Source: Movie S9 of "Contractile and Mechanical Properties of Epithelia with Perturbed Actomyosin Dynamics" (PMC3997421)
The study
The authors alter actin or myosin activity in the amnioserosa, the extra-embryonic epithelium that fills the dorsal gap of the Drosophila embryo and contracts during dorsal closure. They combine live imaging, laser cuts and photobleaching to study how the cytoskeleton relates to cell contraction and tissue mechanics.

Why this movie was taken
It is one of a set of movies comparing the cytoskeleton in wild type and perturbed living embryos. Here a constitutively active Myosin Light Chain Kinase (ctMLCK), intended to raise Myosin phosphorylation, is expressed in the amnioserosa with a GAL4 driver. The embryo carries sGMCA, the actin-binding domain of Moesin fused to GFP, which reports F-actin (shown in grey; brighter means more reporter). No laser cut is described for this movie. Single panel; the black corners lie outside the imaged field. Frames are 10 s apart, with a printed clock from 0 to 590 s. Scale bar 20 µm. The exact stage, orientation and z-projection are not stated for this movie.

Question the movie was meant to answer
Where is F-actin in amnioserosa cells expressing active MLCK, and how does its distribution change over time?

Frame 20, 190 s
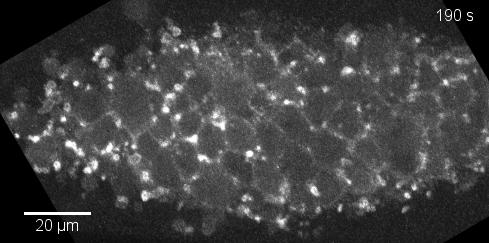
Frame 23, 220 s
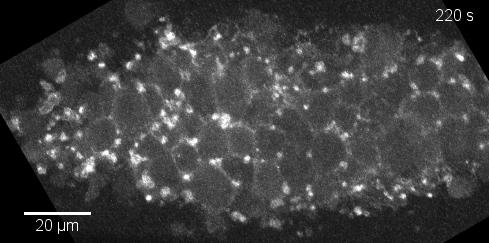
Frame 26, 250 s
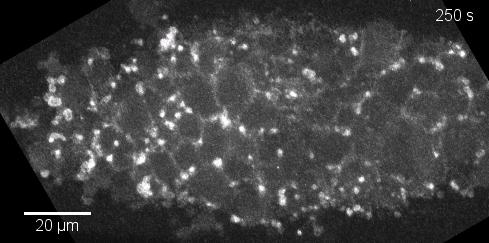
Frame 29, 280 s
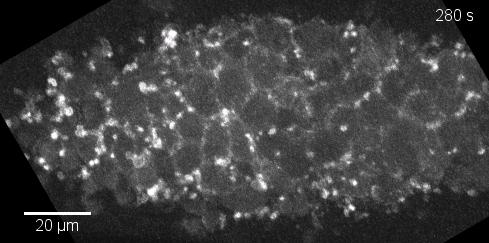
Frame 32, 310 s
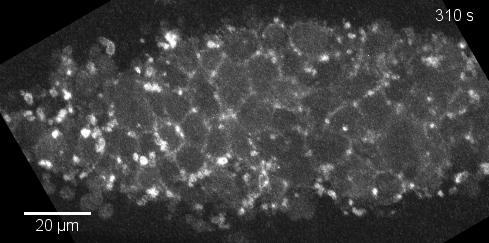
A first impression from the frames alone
One cortical site cycles between hollow and dense F-actin states. Seen: a hollow, actin-rimmed body collapses to an irregular dense clump by 220 s. A clump in the same neighbourhood opens into a mottled body about 5 µm wide at 270-280 s, resolves into a sharp ring about 3 µm wide with a smaller ring beside it at 290 s, and fills in to about 2 µm by 310 s. Established in cultured cells: blebs inflate, rebuild a cortex and retract, and membrane-cortex attachment can stay weak at a used site. Inference: active MLCK may create a local relaxation oscillator, in which gathered cortex raises tension, detaches or ruptures, refills and is gathered again. The dense bodies would then be a phase of a cycle rather than stable aggregates. The identity of the site before and after 250 s is not certain.

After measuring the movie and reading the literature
Bright actin clumps form as blebs shrink
In one fly embryo with an overactive myosin-activating enzyme, hollow actin-rimmed bodies, probably surface blebs, shrank into bright clumps; at one spot this happened twice, but the second body may be a new neighbour and not the first one reopening.

Two tests the strong claim needs could not be run: nothing here marks the membrane, and there are no z-stacks. A third, whether the same body reopens, did not come out in its favour.

The amnioserosa of this one embryo is covered with bright actin bodies. At the place picked by the reader, hollow-to-dense conversion is seen in 2 of 2 episodes. A dim ring in frames 18-22 becomes an irregular clump in frames 23-26, with integrated signal rising about threefold, though its measured width hardly changes. The clump dims; a broad mottled body is there in frames 28-29, a ring in frames 30-31 and a compact bright body in frames 32-33. Drift is small, sharpness steady and neighbours are out of step, so a whole-field focus change is unlikely; z movement of one body is not excluded.

Between episodes the old clump shrinks to a spot while dim material appears beside it, and by frame 30 there are three bodies. New blebs beside the old one fit at least as well as reopening, and 10 s sampling cannot separate them.

The best account is ordinary blebbing: a rimmed bleb condenses as its cortex contracts, then disperses. A second hand-picked place shows two similar rounds. Only about 5 of 14 randomly drawn dense onsets show a rimmed or broad precursor, so this covers some dense bodies. Tracked bodies are short-lived, median 30 s, and number 71 per frame here against 0.13 in wild type and 6.75 with active Diaphanous, one embryo each. That they are surface blebs is inferred.

The oscillator is not supported. Dense bodies return near an old one 102 times against 68.1 expected (ratio 1.50, CI 1.28-1.85), in 95 of 383 tracks, with no preferred delay between 40 and 160 s. This points to favoured places, as fixed cell geometry would give, with no sign of a period. Tension, detachment and rupture were not measured. Two ring detectors and a track-following test failed their controls and are not used; one of them had gone against the claim.

The source paper already says that some foci assemble and disassemble in situ, probably with bleb contraction; Fig. 5C is a single still. Cortex assembly and contraction-driven bleb retraction are established, blebbing is modelled as an oscillation, and myosin enrichment precedes cortex rupture in Dictyostelium. What is left is the ring-to-clump order in this tissue and a modest, untested hint that spent blebs mark places for later ones. A membrane marker with 1-2 s z-stacks would decide it.

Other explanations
1. Adjacent independent blebs as the account of the second opening (0.45; compatible with blebbing). For: three bodies by frame 30, the clump shrinks and fades and is not seen to dilate, 71 dense bodies/frame; most tracks (288 of 383) have no local return. Against: centres stay within a few px in frames 18-31.
2. One body or shell moving through focus (0.10). For: no z information for this movie, 10 s sampling, Rg nearly constant. Against: dense stage about twice the rim's peak, integrated signal triples, neighbours not in step, sharpness steady.
3. Closed intracellular vesicles or macropinosomes with actin coats (0.10). For: round rimmed bodies, no membrane marker. Against: up to about 5 µm, margin domes, authors' blebs. Untested.
4. Local relaxation oscillator (0.05). For: two rounds about 100-120 s apart at this site; excess local return. Against: no preferred delay; average dense body fades without reopening (fixed positions, weak); two rounds cannot show a cycle; no mechanical measurement.
5. Stable aggregates (<0.03). Against: median tracked life 3 frames (30 s; shortened by linking breaks).

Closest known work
NEAREST: PMC3997421 (source, opened): same movie; foci assemble and disassemble in situ, probably with bleb contraction. Left over: the ring-to-clump order, and a weak local return of dense bodies.
PMC3989058 (review, opened, passages): blebs start without F-actin, cortex assembles, its contraction drives retraction (citing Charras 2006). Same order; migrating cells.
PMC4632591 (model, opened, passages): blebbing as an oscillatory expansion-retraction cycle, about 1 min; a model, not one site in an embryo.
PMC7817837 (opened, passages): bleb cycle with RhoA/Rnd3 and actin reassembly in cultured cells; no fixed-site reopening in the passages.
PMC9037949 (opened, passages): myosin accumulates in the actin scar before cortex rupture and bleb initiation in Dictyostelium; nearest to the gather-rupture idea.
PMC12402285, PMC4656187, PMC4718732, PMC3174941 (opened, passages): amnioserosa with ctMLCK or overactive myosin; no bleb passage found.
PMC2064337, PMC2242777 requested, not available.

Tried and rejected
Template ring detector: found the target but missed most rings when strict and took solid spots for rings when lax; population results discarded, including a post-brighter-than-pre result that favoured the claim (mean +8.5, CI 5.6-11.4) and a 17-ring subset whose block CI includes zero (-1.15 to 41.2).
Local-minimum ring detector: 1,303 hits here, 2,101 in wild type, 988 in DiaCA, so non-specific. Its result went against the claim (post>pre in 49% of 844, p=0.34; 37% of 49 for long episodes, p=0.09); discarded as non-specific, not counted as support.
Following dense tracks before onset and after end: rim brighter than centre in 129 of 370 before and 95 of 370 after (both 38); mean width 4.02 v 3.81 px; integrated signal 4,880 v 4,855, no difference (p=0.25). The direction fits ring-before-dense, but the method found a rim in 0 of 12 frames at the known site, so it failed its positive control and is not used.
Onset/end-aligned profiles at fixed positions: no average reopening; blurred by movement, so weak.
Gallery of 14 random onsets: about 9 without a visible rimmed or broad precursor.

